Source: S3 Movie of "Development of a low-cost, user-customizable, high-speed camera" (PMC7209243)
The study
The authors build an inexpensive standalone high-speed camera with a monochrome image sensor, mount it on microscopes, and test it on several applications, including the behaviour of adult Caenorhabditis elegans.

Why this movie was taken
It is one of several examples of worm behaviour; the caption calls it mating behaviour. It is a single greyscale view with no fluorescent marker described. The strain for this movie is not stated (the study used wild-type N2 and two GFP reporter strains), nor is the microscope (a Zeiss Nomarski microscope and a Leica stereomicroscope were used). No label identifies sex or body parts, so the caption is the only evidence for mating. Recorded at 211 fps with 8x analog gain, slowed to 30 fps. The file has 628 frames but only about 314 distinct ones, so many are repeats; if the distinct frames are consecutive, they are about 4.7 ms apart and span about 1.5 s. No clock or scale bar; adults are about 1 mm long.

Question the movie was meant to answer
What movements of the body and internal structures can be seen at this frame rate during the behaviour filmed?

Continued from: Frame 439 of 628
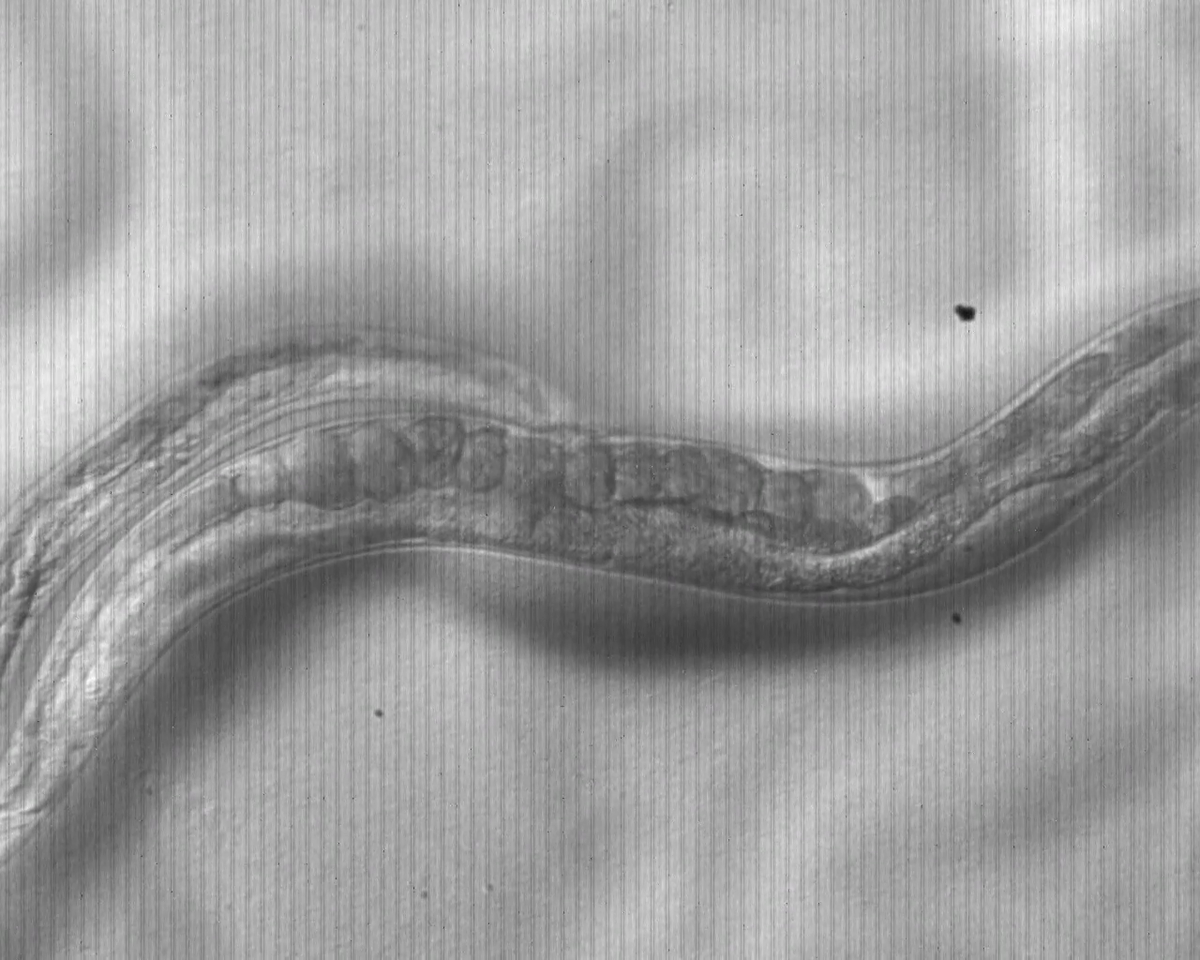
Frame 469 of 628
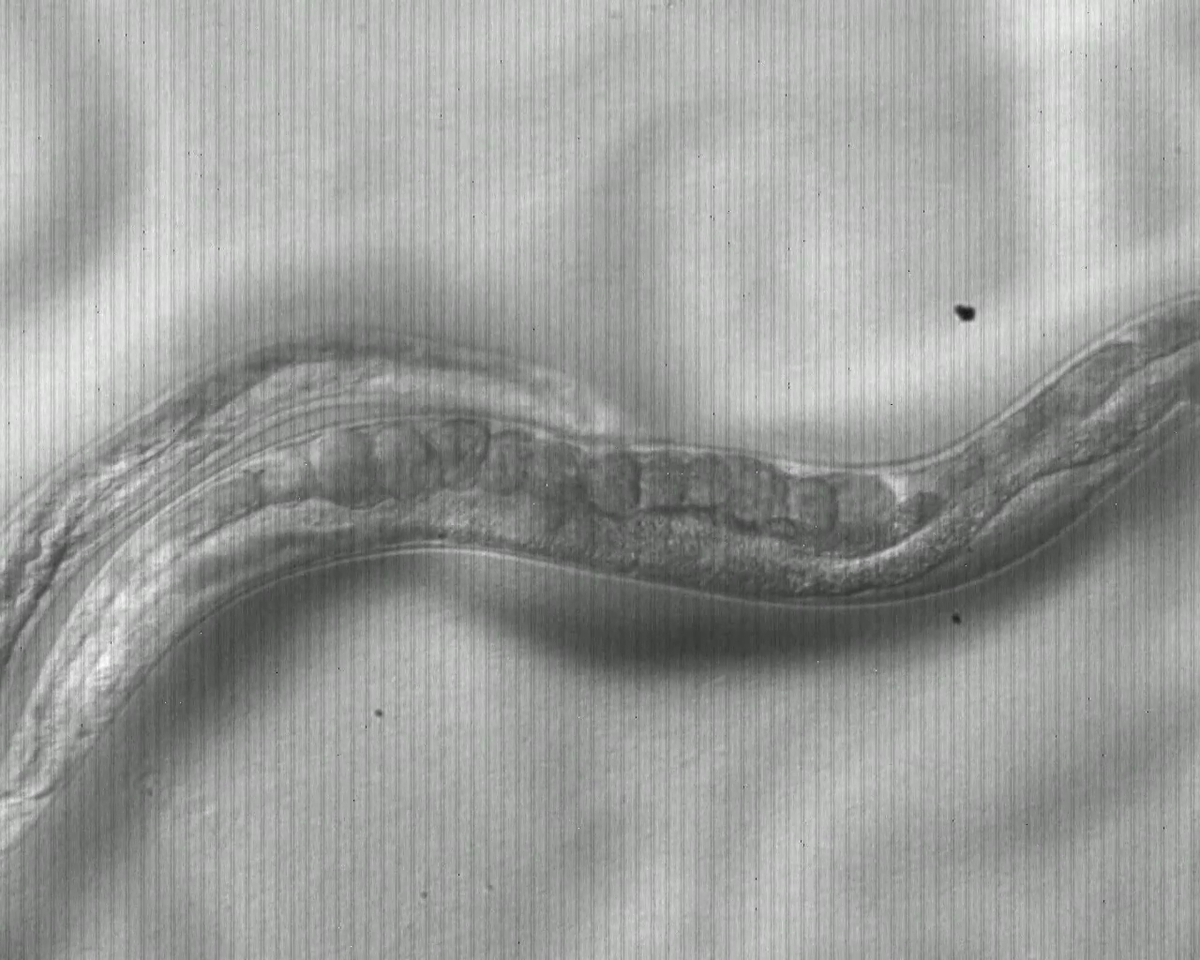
The partner surges and starts to regain the ground he had lost along her flank, while the larger worm also crawls faster. Over about 0.07 s, if the distinct frames are consecutive, her cleft and boxy cells advance by nearly a fifth of a body width, so her speed approaches 0.2 mm/s. Her S-bend stays nearly fixed, so body-wall muscles are probably passing the same bend along her body faster.

The partner's visible body, from arch to tip, advances about a third of her body width, roughly 0.35 mm/s and several times his previous speed. His tip, which had been level with the dip, now lies past it again, toward the next boxy cell. Drag or a grip could not move him faster than she moves, and tissue far from the tip travels as far as the tip does, so the gain is a real slide, probably driven by his own body-wall muscles. If the tip is his tail and the dip the vulva, this is a backing burst faster than the median scanning speed of about 0.18 mm/s reported for males (PMC3618225), possibly a correction for having lagged. Her cells keep their order, carried passively.

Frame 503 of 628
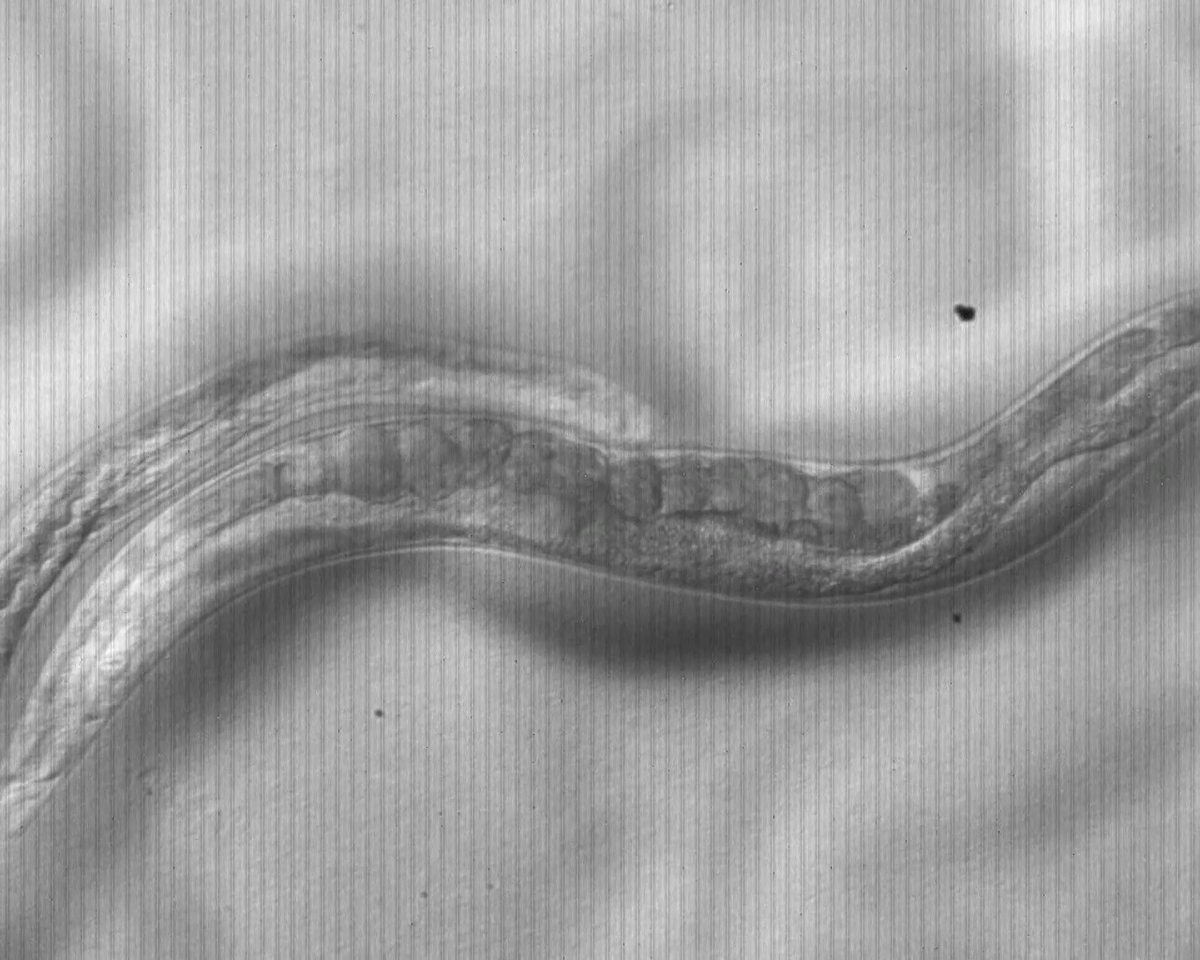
The larger worm keeps crawling, a little slower than her peak, and the partner still gains on her before settling toward her pace. Over about 0.08 s, if the distinct frames are consecutive, her cleft and the cells at both ends of the row advance together by a little under a fifth of a body width, roughly 0.15 mm/s. Her S-bend stays in place, so body-wall muscles are probably passing the curve along her body without a new reversal or turn.

Tissue along the partner's arch advances nearly a third of her body width, fastest at the start and nearly down to her speed by the end, and his blunt tip slides farther past the dip. His whole visible body moves, so his own muscles are probably driving it rather than drag or a simple extension of the tip. If this is his tail, he is not fixed at the dip, which argues against a spicule hold there.

The dip travels with the same two cells while the tip leaves it, again showing that it belongs to her. The cells keep their order, with no egg release.

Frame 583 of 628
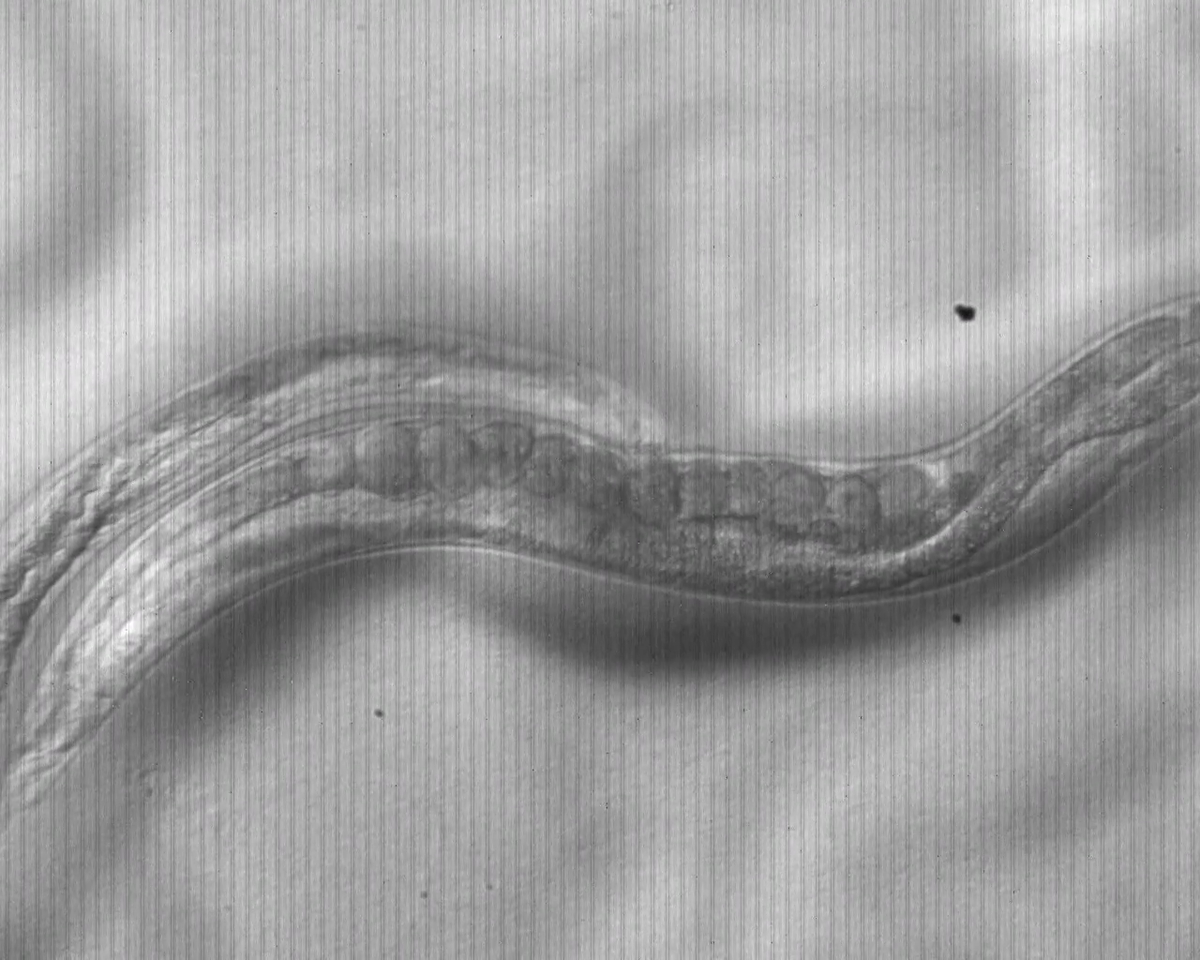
The larger worm slows to a gentle creep, and the partner slows even more. Over about 0.19 s, if the distinct frames are consecutive, her cleft and boxy cells advance gradually by only about an eighth of a body width, well under the previous pace and near 0.05 mm/s. Her S-bend stays in place, so her body-wall muscles have probably slowed the wave passing along her without reversing it.

The partner moves on briefly, then nearly stops for the rest of the interval, covering a little less distance than she does. Her dip therefore gains only about a twentieth of a body width on him, and his blunt end still lies just past it, so he keeps most of the lead he had gained. If the tip is his tail and the dip the vulva, this could be a pause near it, but simple slowing of his body explains it equally well. Both animals slow together, which might reflect contact between them or coincidence.

Her cells look a little sharper-edged yet keep their order and rounded shapes, more likely from a slight focus change than from gonad contraction. No spicules or egg release are visible.

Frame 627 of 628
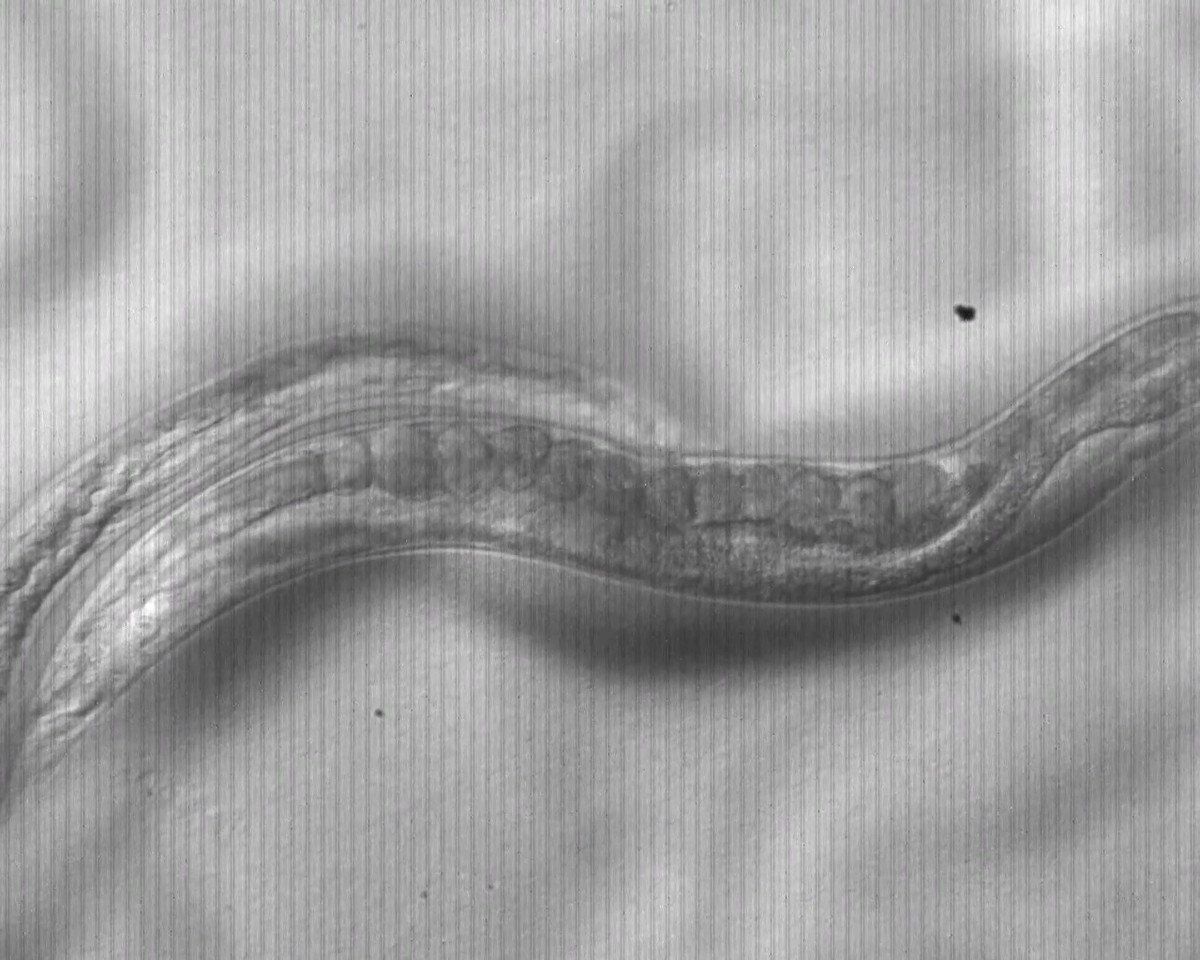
The larger worm picks up her crawl slightly, and the partner moves again with her. Over about 0.1 s, if the distinct frames are consecutive, her cleft, boxy cells and the tissue farther back along her bend advance by about an eighth of a body width, spread through the interval, at somewhat under 0.1 mm/s. Her S-bend still barely shifts, so body-wall muscles are probably still passing the curve along her body.

The partner's tip region advances nearly as far as she does, while tissue farther back along his arch moves about half as far. His tip therefore stays just past the dip, whose outline is now harder to make out. His own muscles, drag or both could move him here, and the smaller motion farther back leaves room for some stretch or pull at the tip. This suits a male keeping contact near the vulva, but his tail, his vulval contact and spicule insertion remain unconfirmed.

Her row of cells keeps its order and moves with her body wall. Across about 1.5 s, the movie shows posture-preserving crawling and a partner sliding back and forth past the dip, with no independent gonad contraction or egg release evident.

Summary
Two pressurised, muscle-driven worms move in contact. Opposing body-wall muscles bend each elastic body, and crawling passes those bends along it. Times assume consecutive distinct frames; speeds assume normal adult size.

From 0 to about 0.6 s, the larger worm, probably a hermaphrodite, holds her S-bend nearly still. The partner's whole visible body slides back by over a third of her body width, stops at about 0.27 s, reverses and returns part of the way. By about 0.75 s she begins to creep, and by 0.9 s she is crawling at roughly 0.15 mm/s through a nearly fixed curve. The partner advances at less than half to about half her speed until about 1.0 s, so her flank slips past him by about a quarter of a body width. He then surges at up to about 0.35 mm/s, while she reaches 0.15–0.2 mm/s, and regains that ground by about 1.2 s. Both slow until about 1.4 s, then pick up slightly to 1.5 s. Her internal landmarks travel about 1.2 body widths overall.

A dip in her edge stays with the same two cells while the partner slides both ways past it, so it is very probably her vulva. The partner's displacement suits a male adjusting his position there, but his sex, the identity of his tip, vulval contact and spicule insertion are unconfirmed. Her reproductive cells keep their order throughout.

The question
The movie answers the question partly. Body movements are clear: the partner slides back and reverses while the larger worm stays still (frames 1–241), both then travel along nearly fixed curves with the partner lagging (321–439), and he surges to catch up (439–503). Internal structures are visible too. Her pale cleft, boxy cells and gut travel mainly with the body wall (321–627), without clear gonad contraction or egg release. Small independent movements could be hidden by roll or focus changes. The mating mechanics remain unanswered, because no rays, hook, spicules or sperm are resolved. The changes described here develop over tens to hundreds of milliseconds, so these frames do not demonstrate a need for millisecond sampling.

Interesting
1. The partner moves back and forth relative to her dip: he withdraws, returns, lags as she crawls, then surges (1–503). The surge outpaces her and involves his whole visible body, so drag cannot explain it. It is faster than the median male scanning speed of about 0.18 mm/s in other work (PMC3618225). I am confident of the motion, less that it is position correction at the vulva. Tracking both bodies while imaging activity in the male's post-cloacal neuron PCA, which reports sliding against the mate (PMC9802279), would test it.

2. A long file of boxy cells extends on both sides of the dip (161, 241, 373). If the dip is the vulva, they may be unlaid embryos, of which a uterus normally stores about 13 (PMC7341117), or unfertilised oocytes, which enter the uterus once sperm run out (PMC5998035). My confidence in choosing between these is low. Staging her age, marking the vulva and spermathecae, and staining DNA and eggshells would separate them.

3. Cells that look boxy early become rounder between frames 321 and 439, as she crawls and they pass over the crest of her bend, and stay so. Bending could be changing pressure on them, but roll or focus is likelier. My confidence in real deformation is low. Fast volumetric imaging of membrane-labelled cells during crawling, with and without a partner, would test it.

